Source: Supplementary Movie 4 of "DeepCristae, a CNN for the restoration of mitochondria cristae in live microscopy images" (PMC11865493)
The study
The authors train a neural network on STED images to restore cristae (the folds of the mitochondrial inner membrane) in low-resolution live images, and try it on several types of microscope.

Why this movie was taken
It follows mitochondria together with endo/lysosomes in live, untreated RPE1 cells (human retinal pigment epithelium), using fast, low-light lattice light-sheet microscopy (LLSM). Green: PKMITO-Orange (label PKMO), a dye for mitochondria that allows cristae to be seen. Red: CellMask Plasma Membrane Deep Red (label PMDR), a membrane dye that, once taken up, marks the endo-lysosomal pathway as a whole, not one compartment. 3D stacks were taken every 0.49 s per channel, so about 1 s per two-colour time point. Images were deskewed and deconvolved, and are shown before and after network restoration of the green channel. The movie includes a whole-cell view (scale bar marked 5, presumably µm) and enlarged regions (bar marked 1). The exact order and layout of the views, and playback speed, are not known.

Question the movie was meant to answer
How do mitochondria and endo/lysosomes behave relative to each other over time, and what internal mitochondrial detail can be seen before and after restoration?

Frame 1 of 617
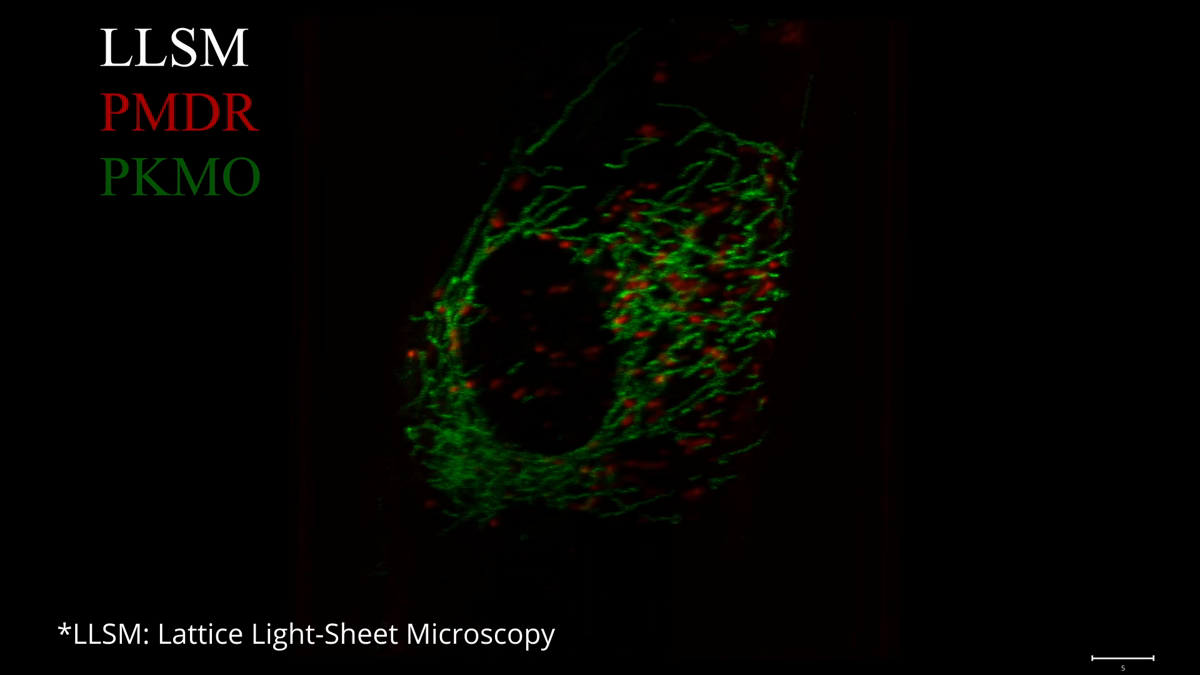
This RPE1 cell keeps its two organelle systems mixed through the same cytoplasm. Mitochondria make ATP on cristae, the inner-membrane folds that PKMO labels, while PMDR taken up from the surface marks endosomes and lysosomes, which sort and degrade cargo. In mammalian cells both kinds of organelle travel on microtubules by kinesin and dynein, and they can touch at contact sites that help regulate mitochondrial fission and exchange lipids and ions. The movie probes how they move relative to each other second by second, and how much cristae detail survives in gentle, fast imaging.

The mitochondria are mostly long, thin tubules, some apparently branched, rather than the swollen or fragmented forms typical of stress, so the network looks healthy. They crowd around the dark, unlabelled oval of the nucleus, and long straight tubules extend along one cell edge, probably following microtubules. Endo/lysosomes are separate puncta, most numerous within the mitochondrial meshwork on one side of the nucleus, perhaps near the centrosome. The few over the nucleus probably lie above or below it. Many puncta lie beside or overlap mitochondria, but overlap in a flattened volume does not prove contact. Individual cristae cannot be distinguished at this scale, and motion cannot be judged yet.

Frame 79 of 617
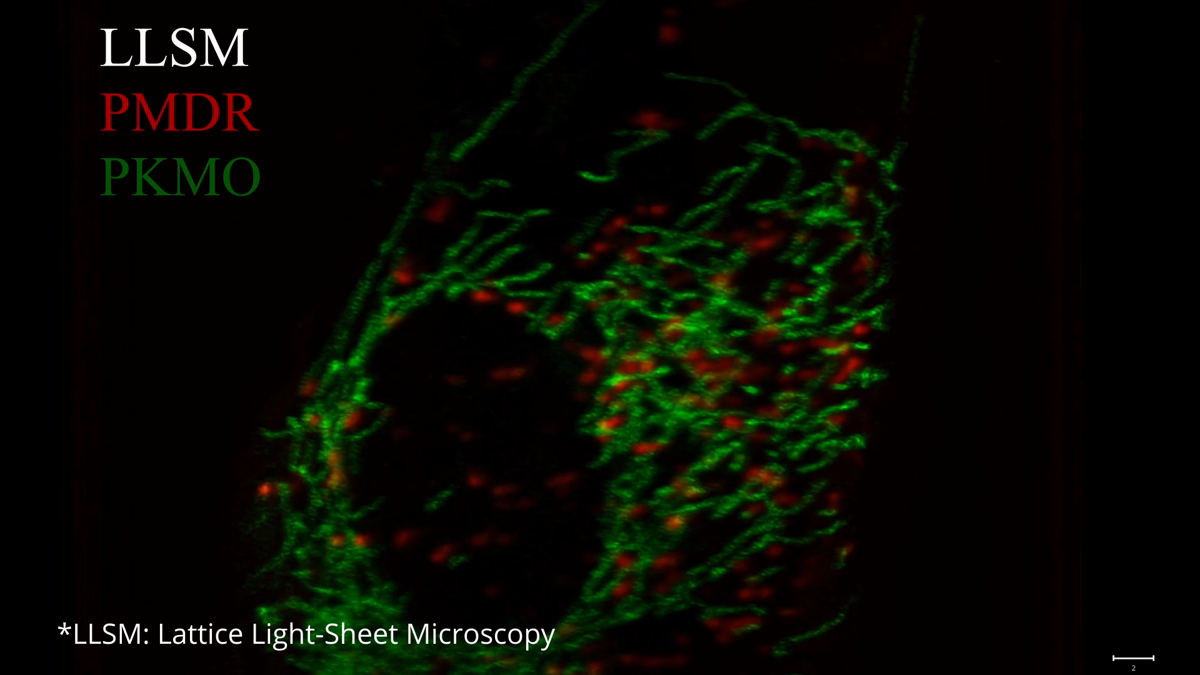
The mitochondria and endo/lysosomes show no movement of their own here: the view enlarges, and every tubule and punctum keeps its place relative to its neighbours, including the cluster over the nucleus. In mammalian cells, motor-driven lysosomes can cover around a micrometre in a second, so such complete stillness probably means a single time point is being held, not that transport has stopped.

The closer view supports the earlier reading of a tubular network, with separate mitochondria fanning out above the nucleus and a tighter mesh beside it. PKMO is uneven along many tubules, giving a beaded look. Clustered cristae could cause this, but so could noise or deconvolution, and cristae are typically only about 100 nm apart, too close to separate here. Endo/lysosomes sit in gaps between tubules and against their sides. Many puncta are stretched in a similar direction, more likely an imaging effect than true tubular endosomes.

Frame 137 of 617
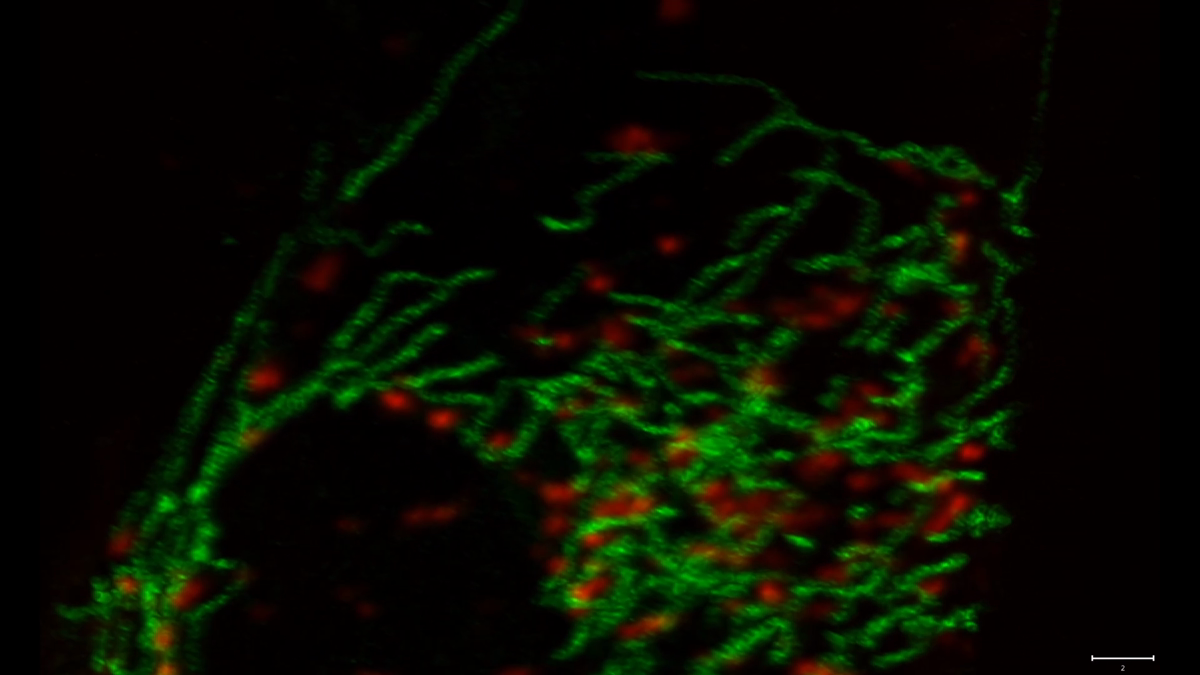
The endo/lysosomes now begin to move on their own, while most mitochondria hold their places. After a long stretch in which the enlarging view still seems to hold one time point, a loose chain of PMDR puncta above the mitochondrial mesh changes arrangement. One punctum now sits alone in the clear cytoplasm below the short, bent mitochondrion, perhaps displaced by about a micrometre, although its identity cannot be traced with certainty. Motor transport along microtubules could do this, as could a shift in depth.

The fan of tubules beside the nucleus and the branch near the cell margin keep their shapes, as expected for long organelles held by drag and tethers. One thin tubule tip near that margin seems to reach further than before, probably by extension, though a dim end becoming visible would look the same. No fission or fusion is evident. The puncta over the nucleus stay put, so movement is selective. PKMO remains beaded, without resolvable cristae.

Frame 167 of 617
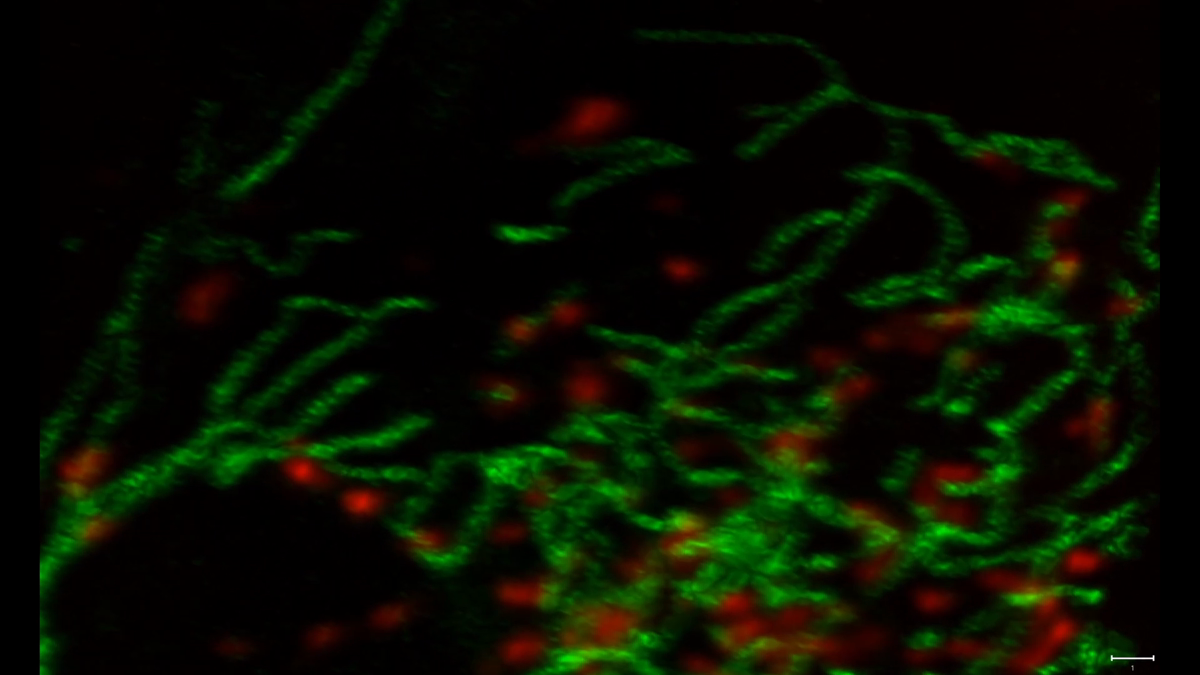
One short mitochondrion in the clear cytoplasm shows a gap in its PKMO, too late and too brief here to call division. The bent tubule stays continuous until the last time point of this stretch, when its lower arm appears as a separate bright piece while the upper arm has straightened and thickened. Drp1-driven fission could start this way, but a thin bridge that dimmed or left focus would look the same. The nearest endo/lysosome lies by the upper arm, away from the gap, so this view gives no evidence of lysosome contact there.

Endo/lysosomes remain the more mobile system. A second punctum appears beside one in the loose chain above the mesh, and PMDR structures within the mesh regroup along mitochondria that barely move. The joined puncta over the nucleus separate, so my earlier note that these stay put no longer holds.

PKMO shows faint cross-banding on some tubules, perhaps cristae, but noise or deconvolution could produce similar stripes.

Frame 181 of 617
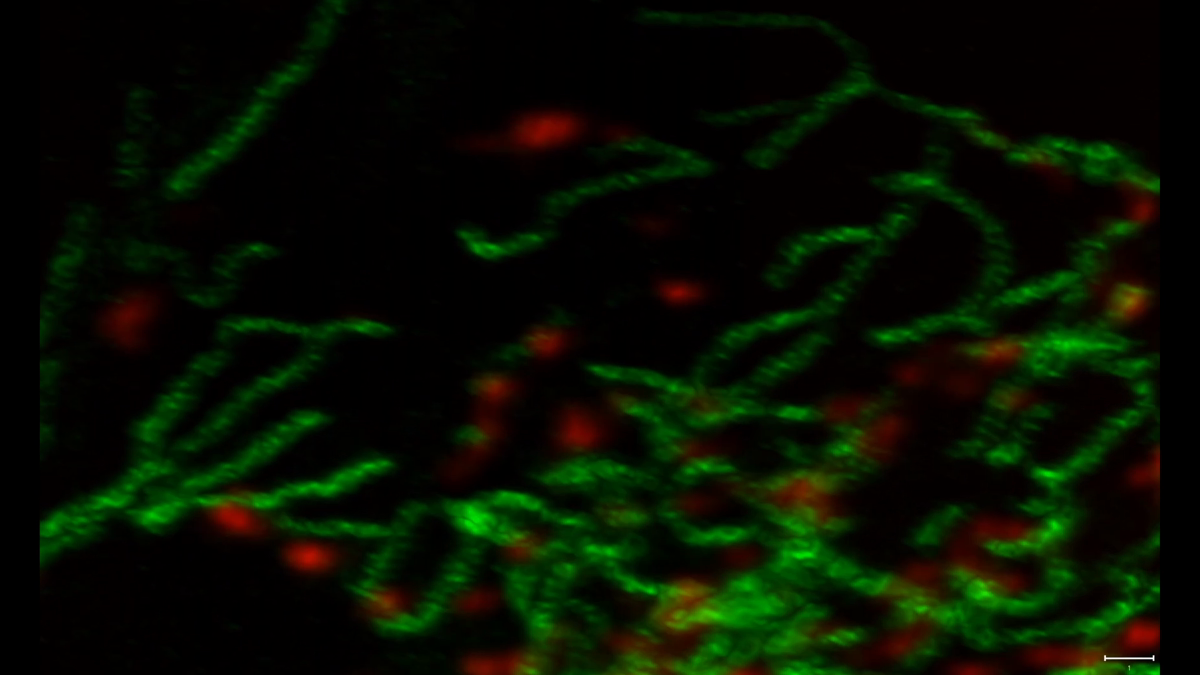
The short mitochondrion in the clear cytoplasm is one continuous tubule again, so the gap was more likely a thin or dim bridge, or a brief shift out of focus, than fission. It lasts a single time point and closes within the next jump of the movie, perhaps a second, which leaves little time for true division followed by mitofusin- and OPA1-driven fusion. The tubule then curls its free lower tip into a hook, showing that a mitochondrion can bend locally while its neighbours keep their shapes.

The endo/lysosomes reorganise faster. In the loose chain above the mesh, the lower PMDR punctum stretches into a tail toward the nucleus, probably through motor pulling, membrane tubulation or a second vesicle arriving behind it. The large structure beside the hooked mitochondrion also elongates, with signal now near its upper arm, but contact cannot be established.

PKMO cross-bands look clearer on several tubules, consistent with cristae or crista clusters, though processing artefacts remain possible.

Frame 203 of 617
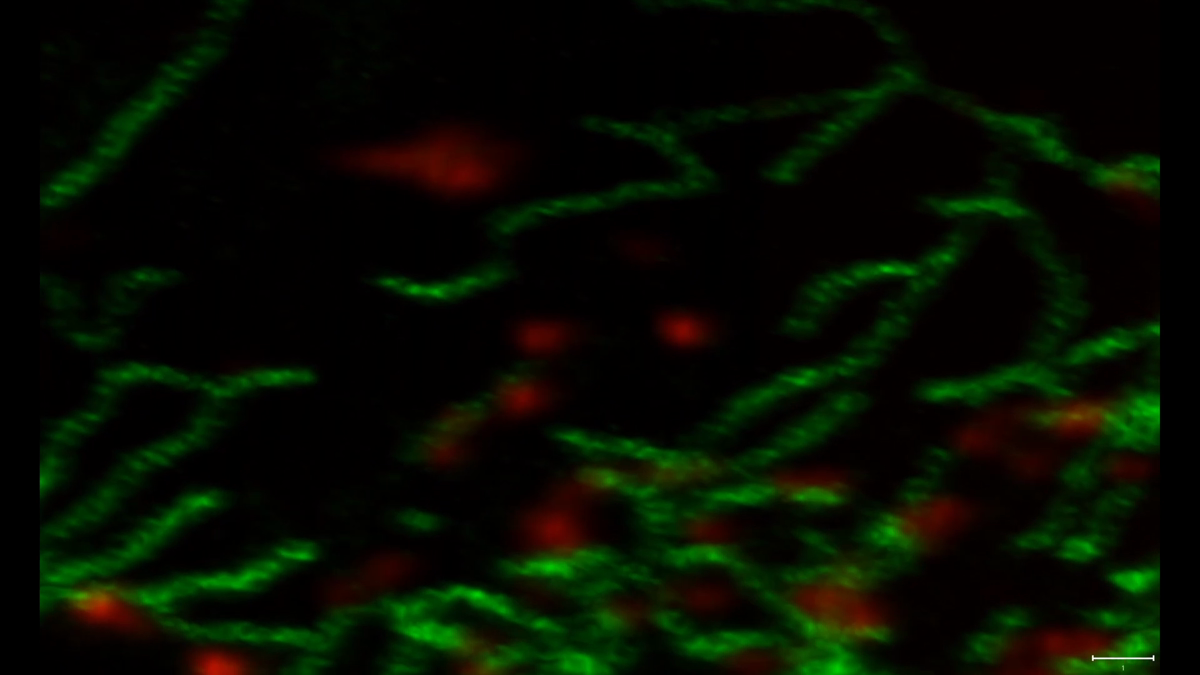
The hooked mitochondrion and a neighbouring branch now come together. Its upper arm swings toward the network while the branch's thin tip reaches out, and the two outlines meet. This could lead to mitofusin-mediated fusion, but crossing tubules at different depths would look the same, and no exchange of contents is shown. The hook also opens, so that curl was a passing bend.

The endo/lysosomes keep regrouping. The tail in the loose chain breaks up, leaving a dim separate punctum toward the mesh, which favours several vesicles over one stretched membrane. Another appears at the chain's far end. The large PMDR structure shifts roughly half a micrometre or more away from the hooked mitochondrion and broadens, so any earlier association there was brief. Other PMDR structures stay against tubule sides within the mesh, consistent with tethering or simply crowding.

PKMO bands cross several tubules like ladder rungs, which fits cristae better than random noise, though processing could still sharpen or create them.

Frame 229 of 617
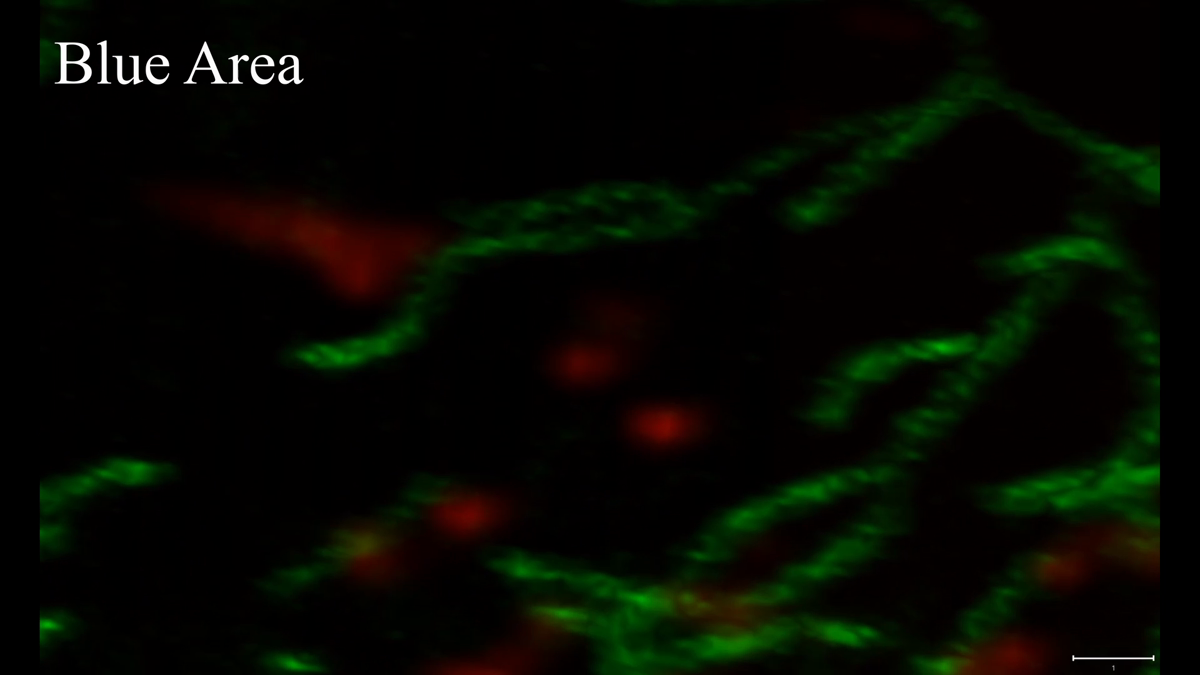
The mitochondrion with the free curved tip now folds its two arms together into a hairpin. The branch's thin tip first swings to touch the kinked upper arm. Then, within one quick step, the open angle between that arm and the rest of the same mitochondrion collapses into two parallel strands, with the branch tip still meeting the kinked end. The meeting could precede mitofusin-mediated fusion with the branch, but close apposition or crossing at different depths would look similar, and a widened tubule with bright edges could mimic the hairpin. Deeper in the network, a tubule tip extends in the same step to meet the one beside it, perhaps closing a loop.

The large PMDR structure comes back rather than continuing away, its broad end reaching the mitochondrion's bend while its tail points outward. It stays there while the strands pair, so it may be a contact, though the timing does not show it drives the change.

The two upper puncta of the loose chain jump about a micrometre closer together, then a dimmer one draws in beside them, probably by motor transport. PKMO cross-bands persist as these tubules move.

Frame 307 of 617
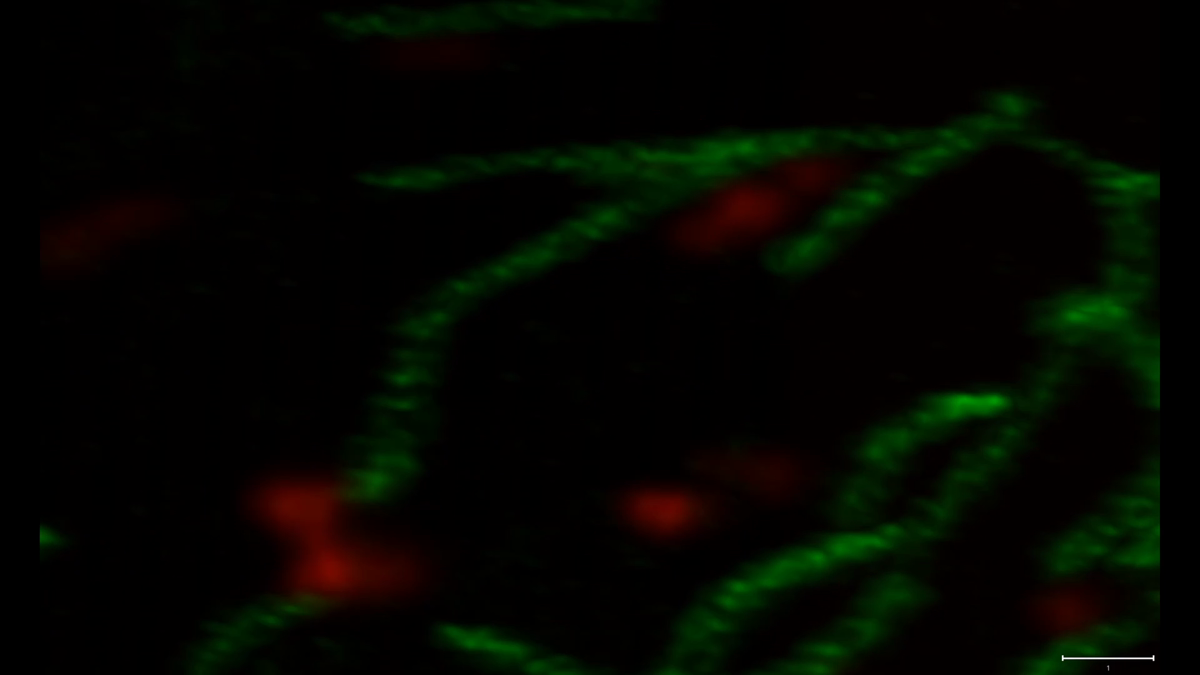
The mitochondrion with the hairpin fold now probably fuses with its neighbouring branch, as the movie's own label says. The branch tip first pulls away from the folded end and leaves a clear gap, so their earlier meeting was not yet a lasting link. The tip then grows back, the fold approaches it, and the two stay joined as the mitochondrion straightens into a Y with one long free arm. Lasting continuity fits mitofusin- and OPA1-driven fusion, though crossing tubules or lack of proof of matrix mixing leave doubt.

PMDR structures sit at the meeting site before and during the joining, so endo/lysosomes may tether or mark it, but chance proximity remains possible. The large PMDR structure slides to the opposite mitochondrial tip, stretches and fades there. Two chain puncta merge in outline and then meet that tip as it shifts toward them.

PKMO rungs are clearest along this segment and lie about 0.3 µm apart. Cristae within a group average about 0.12 µm apart in STED of HeLa cells (PMC6712041), so each rung is more likely a group of cristae, or a limit of sampling and processing, than a single fold.

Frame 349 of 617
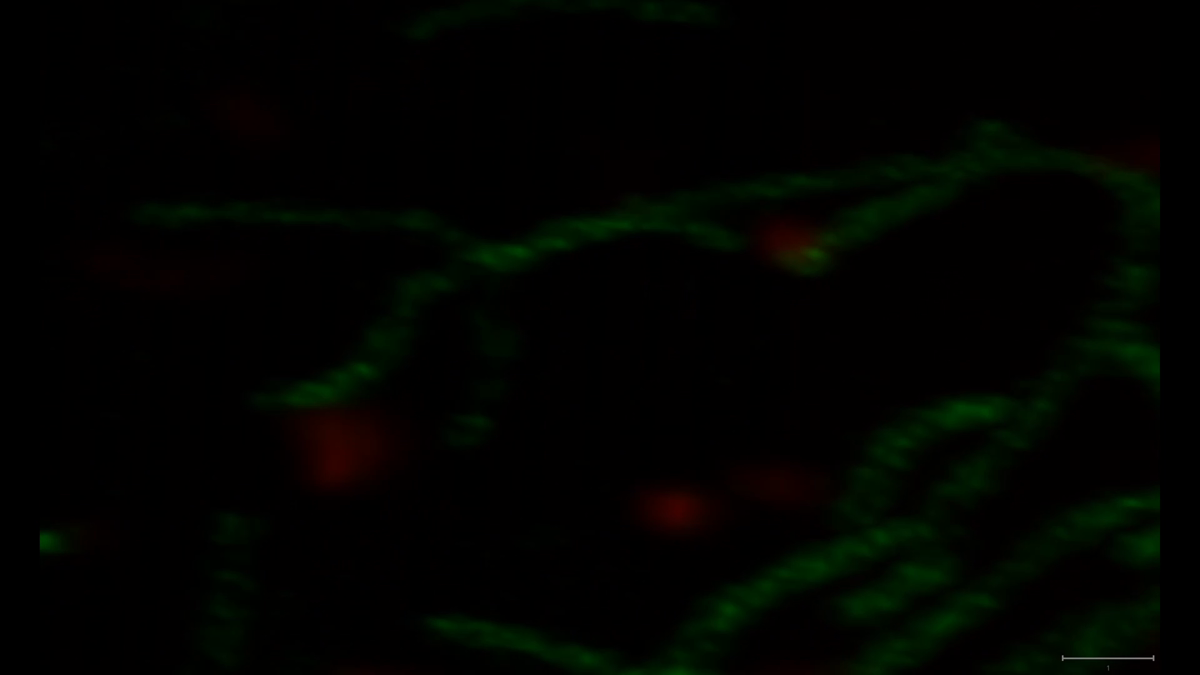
The joined mitochondrion holds together while it is reshaped, which strengthens the case for fusion. Its thin free arm ends about 2.6 µm further out, mostly because the whole fork slides roughly 2 µm the same way, with little lengthening of the arm itself, and the link to the branch persists. Pulling by microtubule motors is likely, though two crossing or side-by-side tubules sliding over each other would also carry the fork along.

The lower arm's tip bends into a foot while the PMDR cluster beside it splits into three puncta. One of these streaks away and leaves the site; the rest become a curved strand touching the foot, then gather into one round body and separate from it. Vesicle merging or clustering fits, but stacking in depth would too. The body later returns to the tip, so the association is intermittent.

A faint side tubule appears below the fork, either growing or rising into view. Near the branch's stub, a short spur now points at the stub's tip; two PMDR puncta converge in that gap, perhaps marking another contact, with fusion unproven. Both labels dim together at the end, probably a display fade, so it does not indicate depolarisation.

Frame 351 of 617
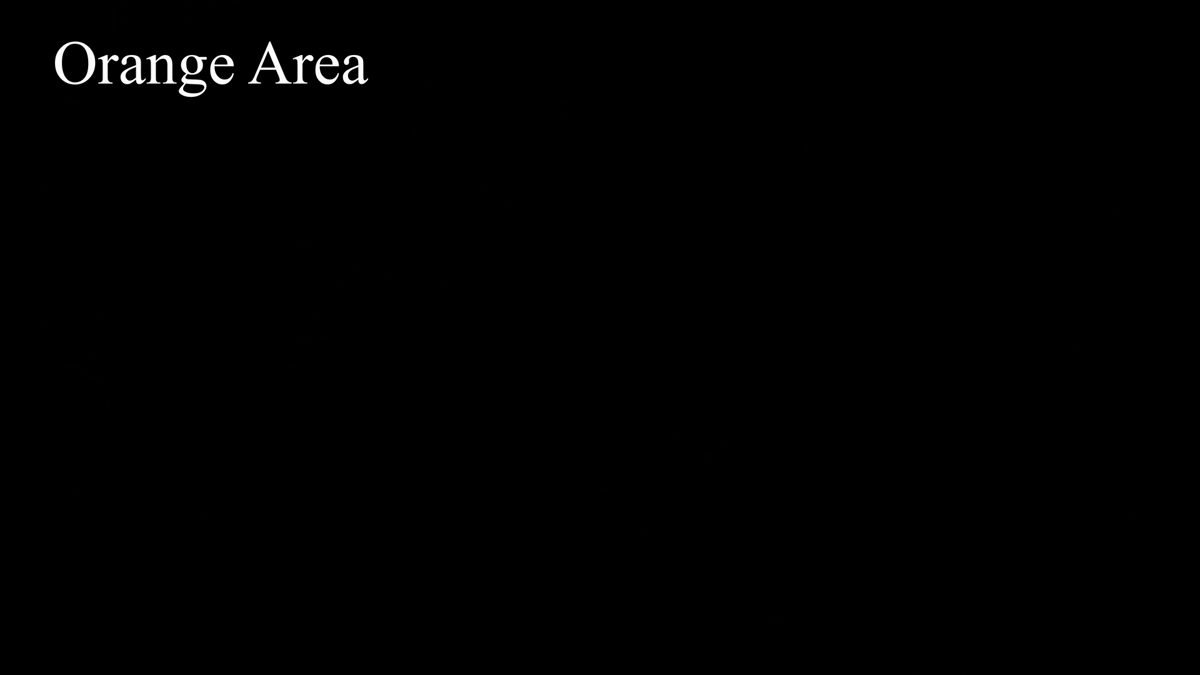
The cell shows no organelle behaviour here, because a title card for another marked area replaces the image. PKMO and PMDR vanish together within two frames, which confirms that the dimming I noted was an editing fade: the mitochondria did not lose membrane potential or dye, and the endo/lysosomes did not leave.

The sequence therefore ends with the probable fusion still in place. The forked mitochondrion was linked to its branch when last seen, with a PMDR body beside its lower foot and another at the narrow gap between the branch's stub and the facing spur. Whether that second gap later closes by fusion stays open.

The next area probably comes from the same cell, and its clock may restart, so differences from the last view should not be read as change over time. It can test whether endo/lysosomes recur at mitochondrial tips and junctions elsewhere, or whether crowding explains their meetings.

